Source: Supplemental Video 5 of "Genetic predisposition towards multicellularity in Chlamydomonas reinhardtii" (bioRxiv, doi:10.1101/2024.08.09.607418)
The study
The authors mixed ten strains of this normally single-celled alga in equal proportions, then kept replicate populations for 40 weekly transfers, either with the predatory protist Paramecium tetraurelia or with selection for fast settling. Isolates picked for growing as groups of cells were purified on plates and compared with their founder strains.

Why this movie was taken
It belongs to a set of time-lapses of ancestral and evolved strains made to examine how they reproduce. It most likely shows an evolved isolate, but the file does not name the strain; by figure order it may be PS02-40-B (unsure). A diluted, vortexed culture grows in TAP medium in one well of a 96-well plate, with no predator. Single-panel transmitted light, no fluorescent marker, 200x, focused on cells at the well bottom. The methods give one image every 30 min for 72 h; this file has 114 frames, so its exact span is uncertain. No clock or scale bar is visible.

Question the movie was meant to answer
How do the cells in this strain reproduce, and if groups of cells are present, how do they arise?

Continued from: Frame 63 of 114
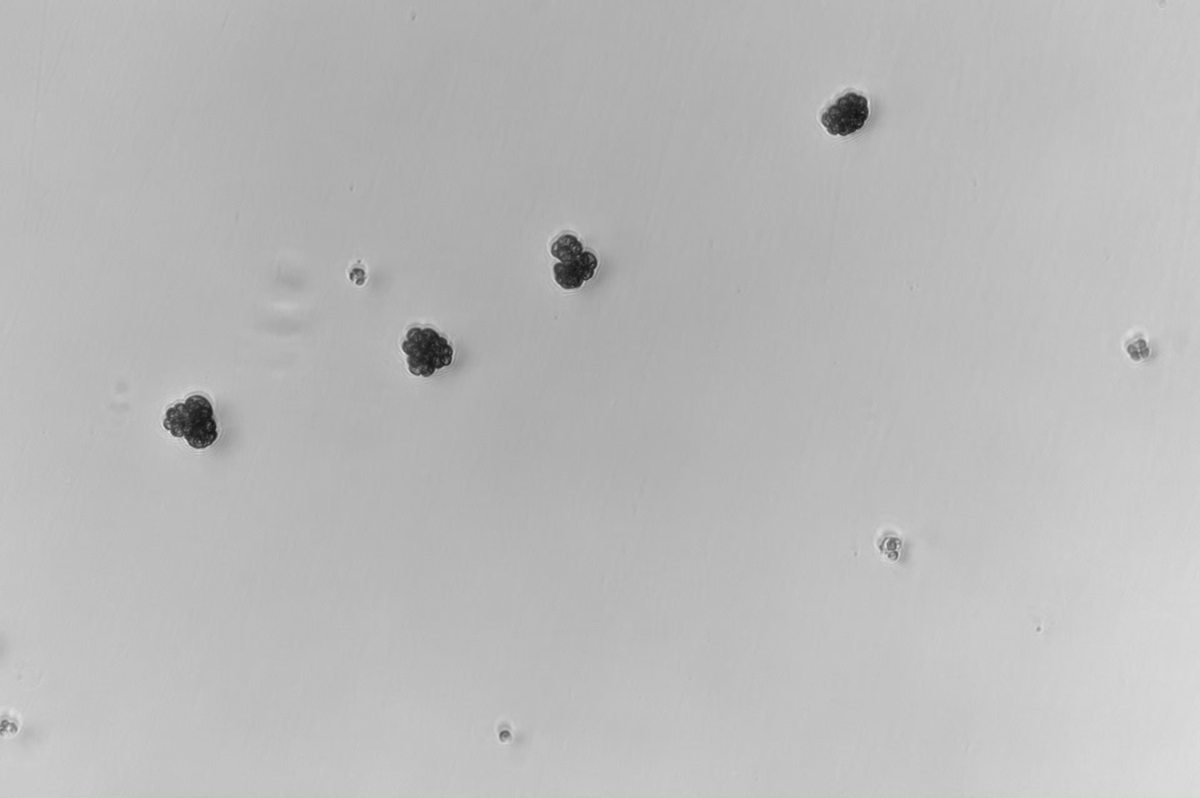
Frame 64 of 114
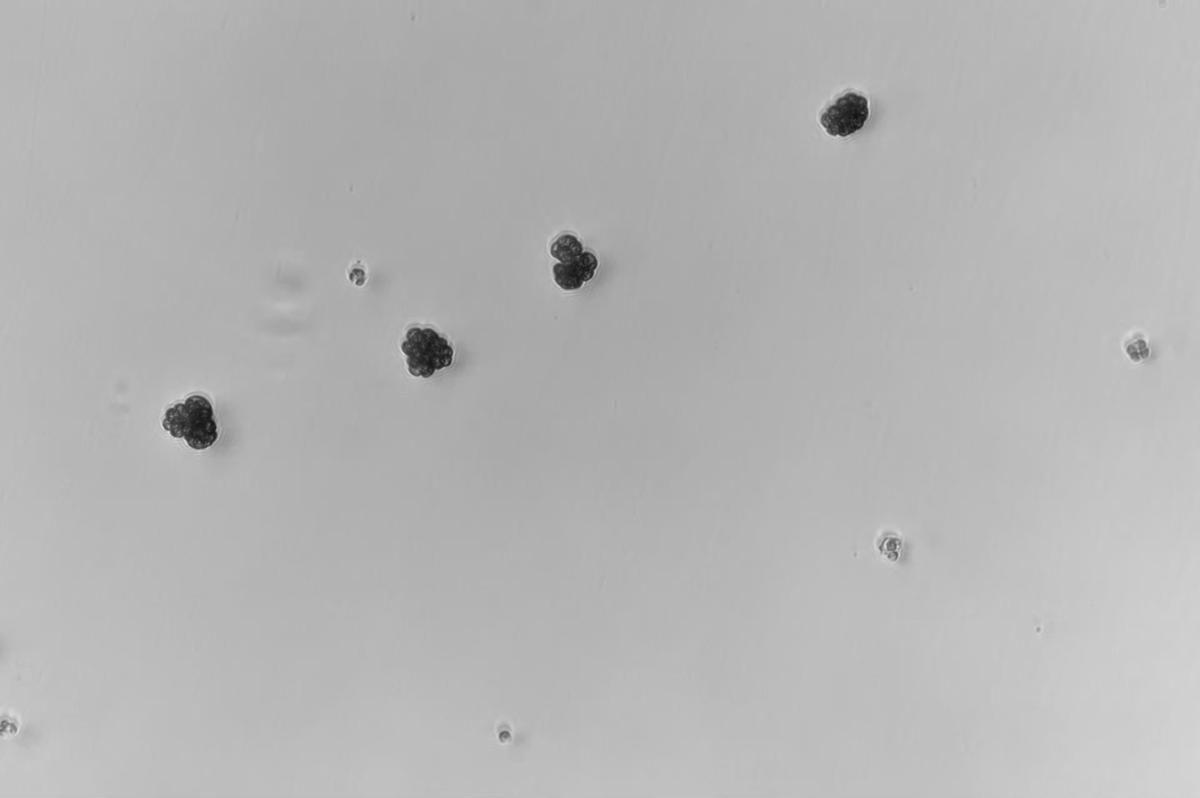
The living clusters did not visibly change over this single step (30 min by the stated interval). All four keep the same lobes, no daughter has newly cleaved, and none has left or joined, so the cells are probably still in G1, with growth too slow to register in one interval.

The inert bodies are unchanged too. The pale tetrad still holds its four cells in the same cross-like packing, after what would be more than 31 h without growth. If those cells are dead or arrested, their cohesion probably needs no ongoing metabolism, which would suit passive confinement by an undigested mother wall. That is only a hint about the growing clusters, because a dead tetrad could not release lytic enzyme anyway. The tetrad and the clusters share the same medium, so its lack of growth probably reflects the state of its cells rather than a general shortage of nutrients.

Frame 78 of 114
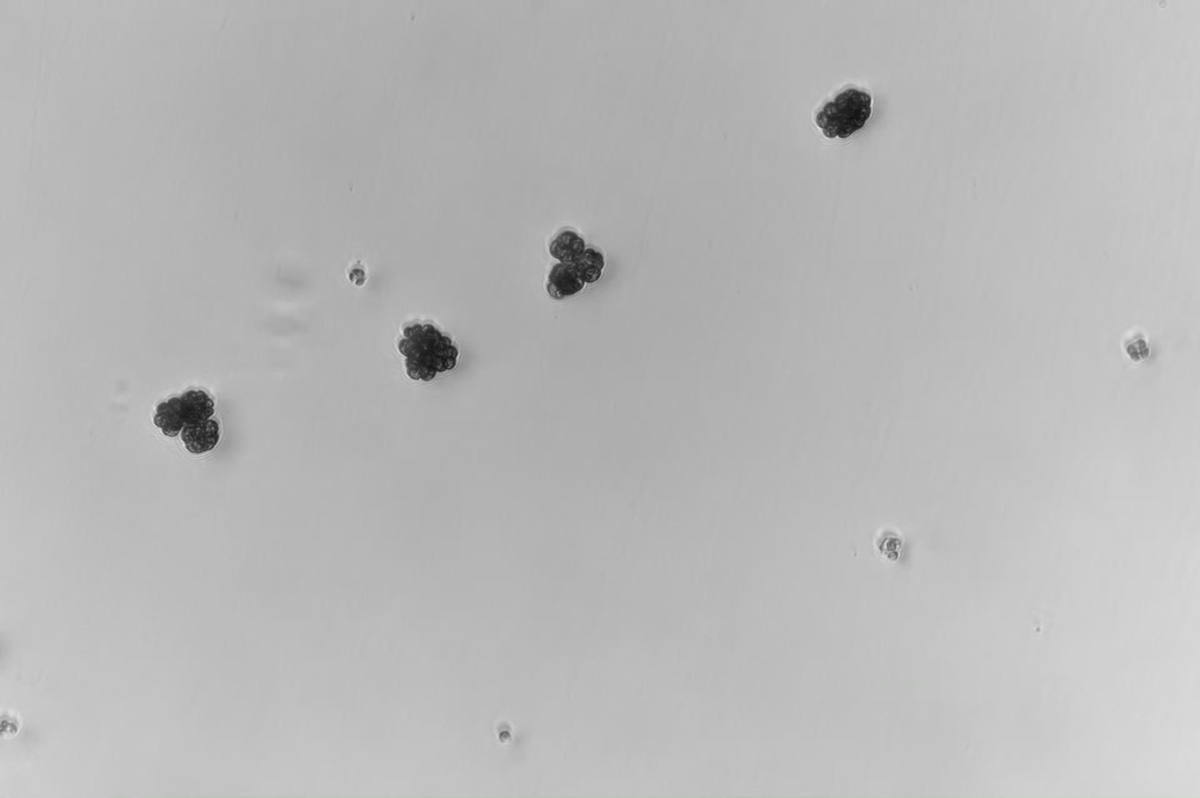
The attached cells have begun a second multiple fission, roughly 25 h after the first, while the groups loosen between packets. In the leftmost cluster, the large smooth upper lobe furrows from about 34.5 h and is a packet of small cells by 37.5 to 38.5 h. A cell at the central cluster's upper edge is cleft by 36.5 h and shows several small cells by 38.5 h. In the middle-upper cluster, the right-hand packet's outer cell breaks up between about 36.5 and 38.5 h. Bursting of an old wall around cells divided earlier could give a similar look, but the appearance of furrows before small cells favours cleavage. Neighbours remain undivided, so timing is still set cell by cell.

The seams also open. A notch deepens beside the leftmost cluster's upper lobe at about 33.5 h, and by 38.5 h its lower packet pulls away but keeps contact. In the middle-upper cluster, within one step to 37 h, the lower packet swings outward and a paler rounded cell protrudes from its edge. The lobes roughly match the original large cells, so each is probably one mother's progeny, and older linking material may give way first. The abrupt shifts fit sudden release of strain.

All four clusters widened, by 14 to 21%. No packet has detached, no cell joined, and the pale bodies remain inert.

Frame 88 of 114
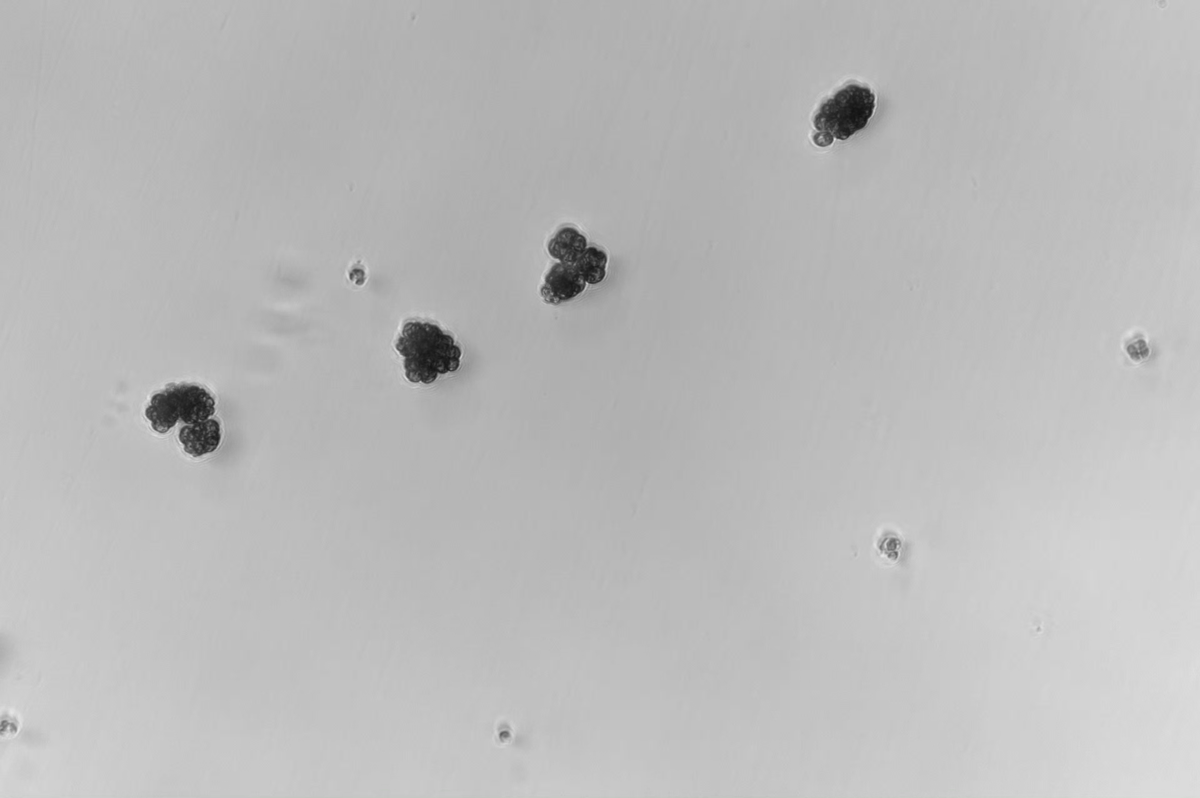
The second fission is spreading through the groups, and they open further along their seams while staying connected. In the middle-upper cluster, the pale cell protruding from the lower edge divides into two lobes by about 41.5 h and then into several small cells. In the central cluster, a rounded cell at the left edge is cleft by 41.5 h and is a patch of small bumps by 42.5 to 43.5 h, while the cells at its lower right stay round and undivided. Division is therefore asynchronous within one group, as in the first fission.

In the leftmost cluster, the cleft widens mainly between what would be 41 and 42.5 h, beginning with a jump at 41.5 h. The upper packets now form an arc, and the lower packet hangs on at one side, so a small remaining bridge of wall or matrix probably holds it. Growth or division probably strains walls that are weakening in places.

The cluster farthest up, compact until now, pushes out one rounded, paler cell from its lower end at about 42.5 h. This looks like a cell already visible at the group's edge that shifts outward within one 30 min interval and remains attached, which fits a local wall rupture better than growth or recruitment. No propagule has detached.

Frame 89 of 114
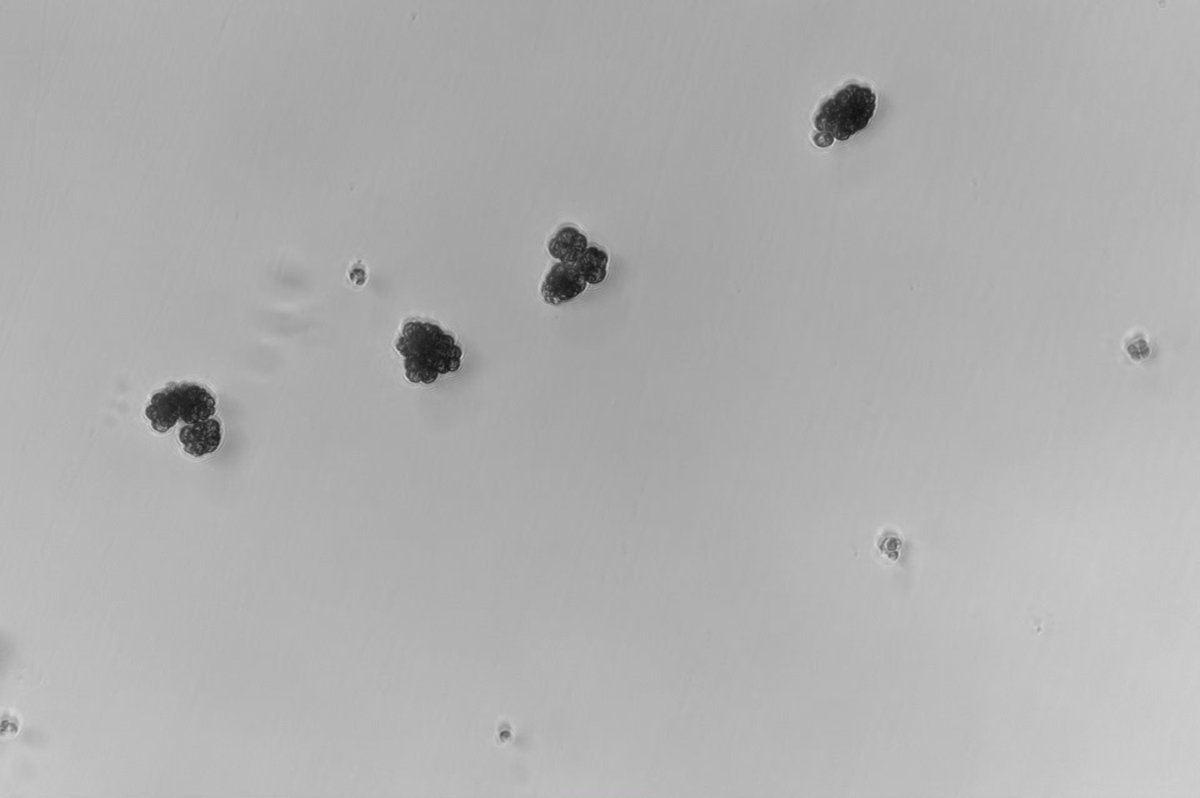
The groups did not clearly change over this 30 min step. In the middle-upper cluster, the small pale cells at the lower packet's edge still protrude and the packet keeps its place; they are less distinct only because this image is dimmer. About 2.5 h after their mother began to divide, these cells have neither hatched nor scattered, so products of the second fission are being retained as those of the first were.

The rounded cell that emerged from the uppermost cluster remains attached and looks undivided, so that local opening has not yet led to release. The leftmost cluster's lower packet still hangs by its bridge, and the central cluster shows no further cleavage beyond that already under way. The pale tetrad and other inert bodies are unchanged.

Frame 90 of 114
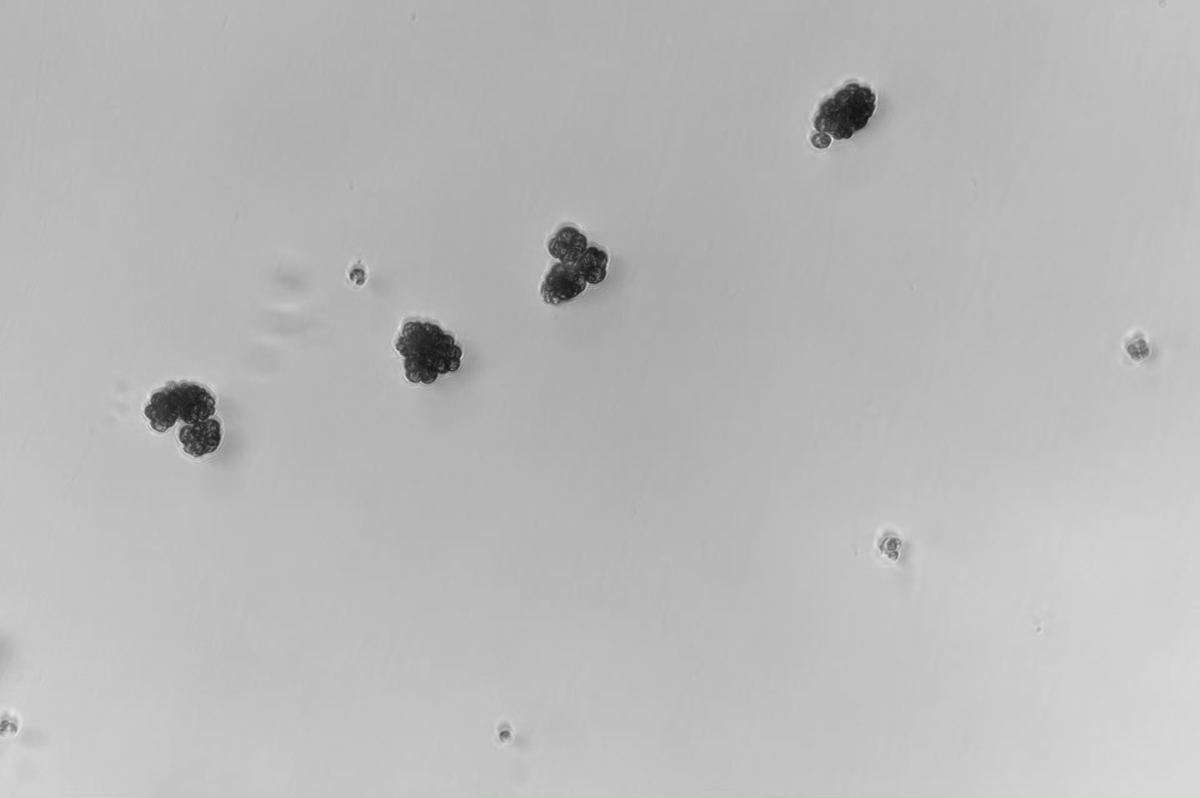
The rounded cell outside the uppermost cluster moves slightly farther out over this 30 min step and looks rounder, while the other groups barely change. It keeps contact and still looks undivided, so the opening it came through is probably still yielding without letting it go. About 2 h after it emerged, it has not swum away, so it probably lacks working flagella or is still tethered by wall or matrix, neither of which can be resolved. A smooth cell beside that opening now looks indented, a possible start of cleavage.

The middle-upper cluster's pale cells still protrude from its lower packet. The leftmost cluster's lower packet still hangs from its narrow contact, and its mottled texture would fit small cells from a second fission, but overlapping cells could look the same.

No cell has joined or left, and the pale tetrad and other inert bodies remain unchanged.

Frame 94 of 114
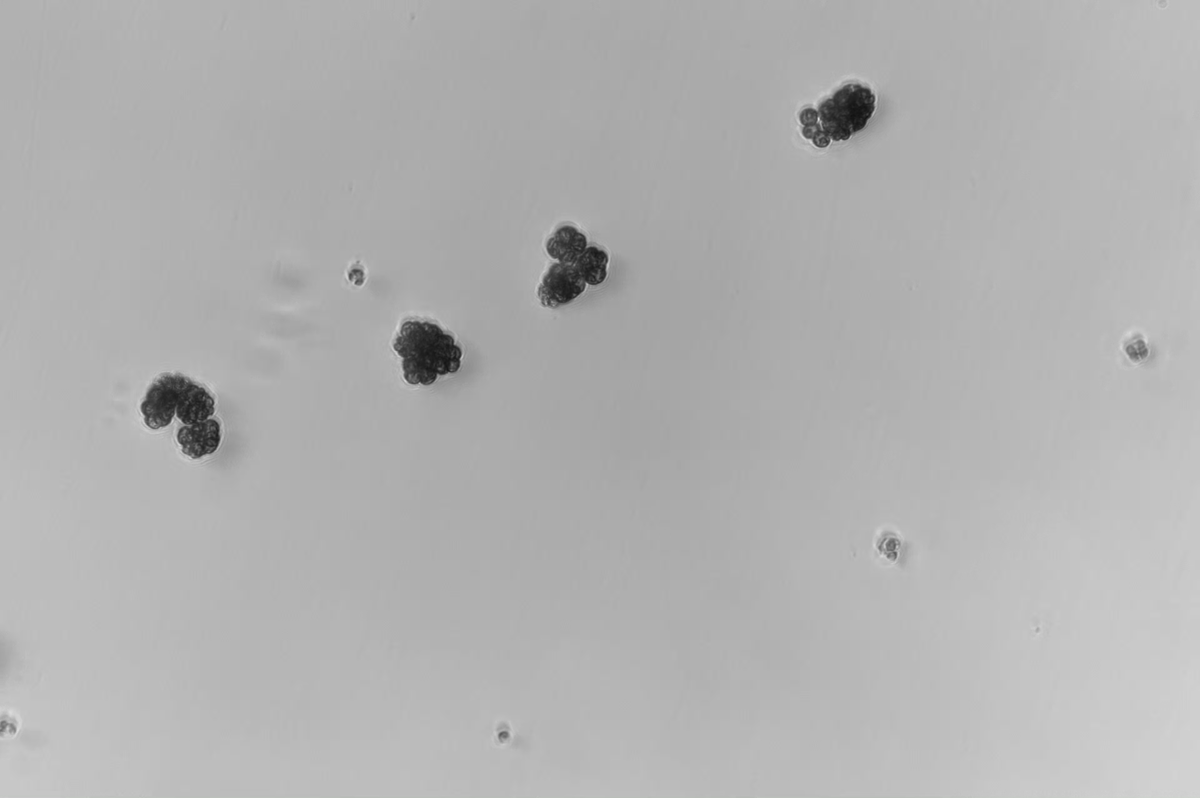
The uppermost cluster is now spilling several cells through the same weak spot, and they still stay with the group. By what would be 45 h, two similar rounded cells lie beside the one that emerged earlier, forming a short row with a gap opening behind it. They appear within one 30 min step and then hold still for 1.5 h. The first cell keeps its size, so the newcomers probably came from inside the cluster rather than from its division. A wall rupture that widened under pressure from growing or dividing siblings fits best. This looks like incomplete hatching: the enclosing wall opens, but remaining wall or matrix tethers the cells and none swims off. Beside the opening, what was one smooth cell now appears as two or three small lobes, so the second fission has probably reached this cluster too.

In the leftmost cluster, the upper arc bends further at about 45.5 h and deepens the cleft, again abruptly, while the lower packet keeps its contact. The middle-upper cluster's small pale cells still project from its lower packet. The central cluster and inert bodies barely change.

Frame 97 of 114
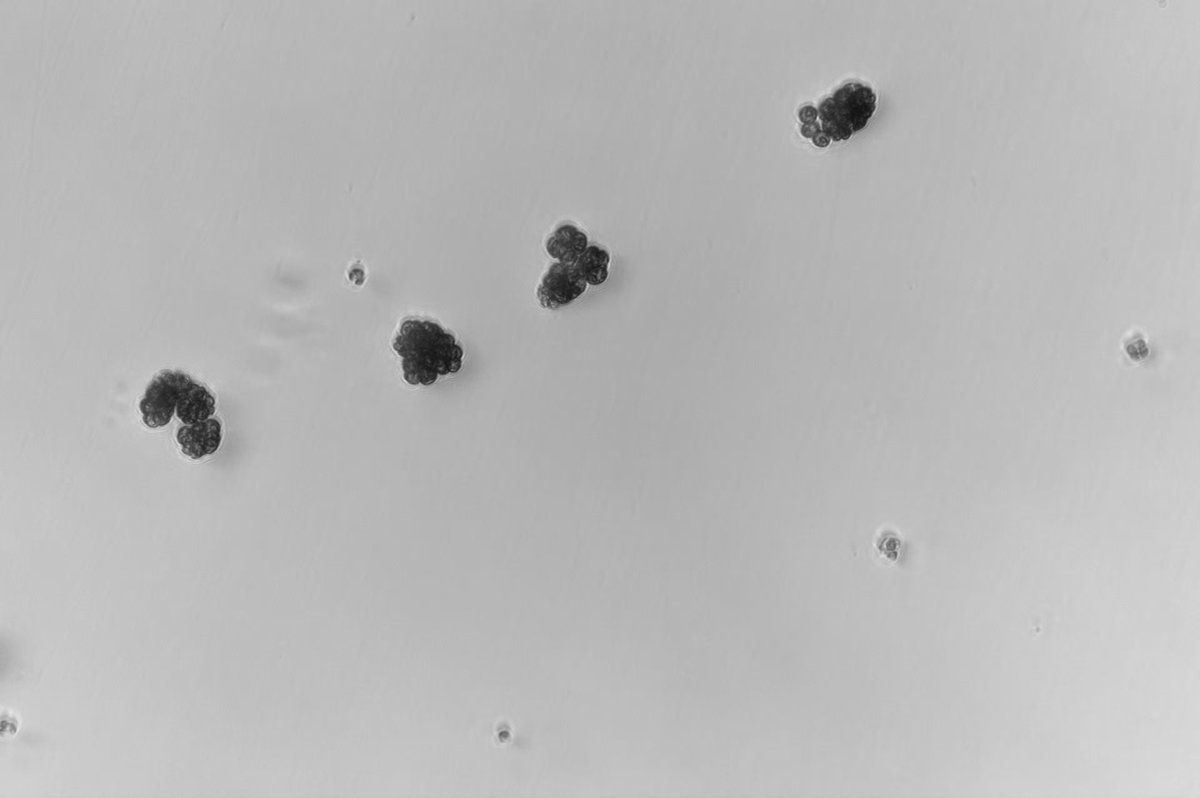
The groups are holding together with only a slight further loosening, which suggests that the remaining links can bear the strain from the openings made earlier. In the leftmost cluster, the upper arc shifts slightly outward in small steps, and its right-hand packet becomes a little more distinct. The lower packet stays nearly still on its narrow contact. Slow growth pressing on a partly opened seam would explain this gradual change, but a slight tilt of the arc could too.

The cells spilled from the uppermost cluster stay in their row, the first about 5.5 h after emerging and the others about 3 h. Newly hatched swimmers would normally have left by now, so this strengthens the case for tethering or lack of motility. They neither clearly enlarge nor divide.

The middle-upper and central clusters show no clear new cleavage, no group has shed a propagule, and the inert bodies are unchanged.

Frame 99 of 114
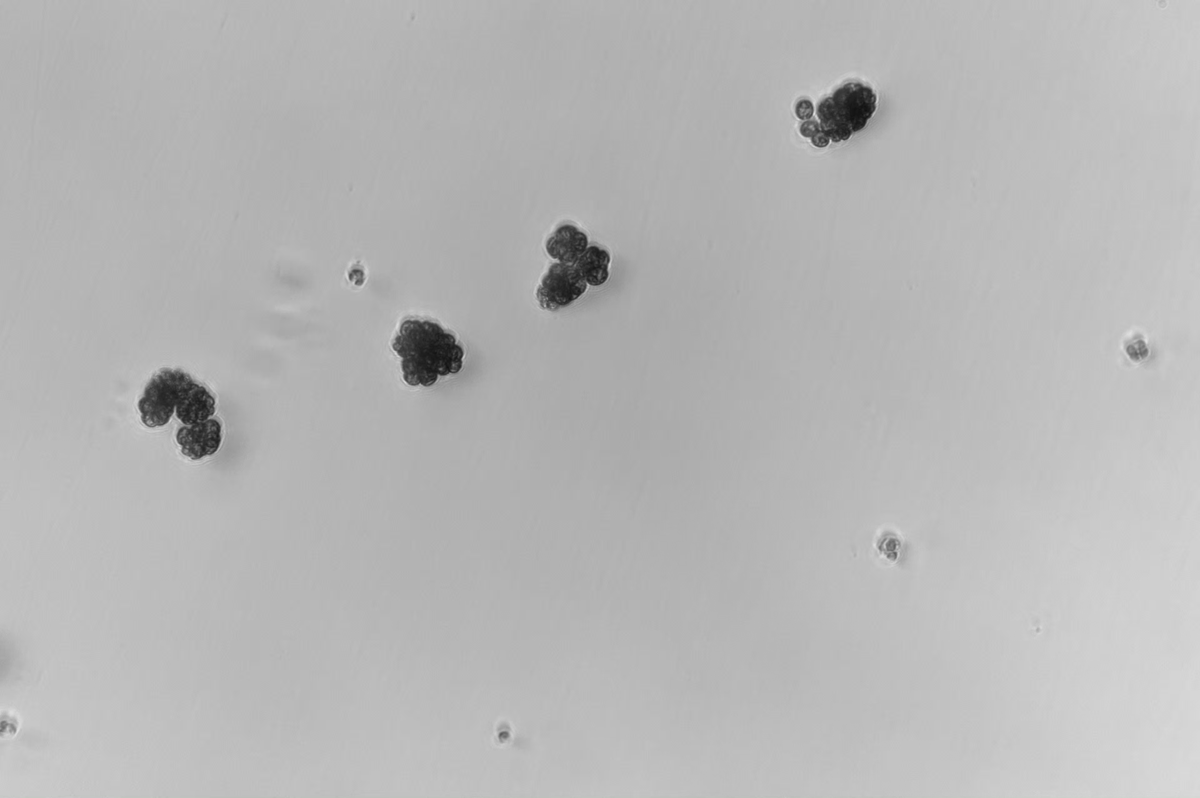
The row of cells spilled from the uppermost cluster is loosening, which probably means the wall or matrix holding them is stretching or partly giving way. Mostly by what would be 48.5 h, the spilled cell at the end of the row farthest from the first opening moves outward, widening the gap between it and the main mass. It then stays there at 49 h, apparently still touching or very close to its neighbour. A swimmer would probably have left the area, so a passive shift on a flexible remnant fits better, although slow detachment is possible. Its size barely changes, so growth or division did not move it.

In the leftmost cluster, the arc spreads very slightly farther while the lower packet keeps its contact, continuing the slow opening seen before. The middle-upper and central clusters show no clear new cleavage. No cell has clearly left a group, so release remains partial, and the inert bodies are unchanged.

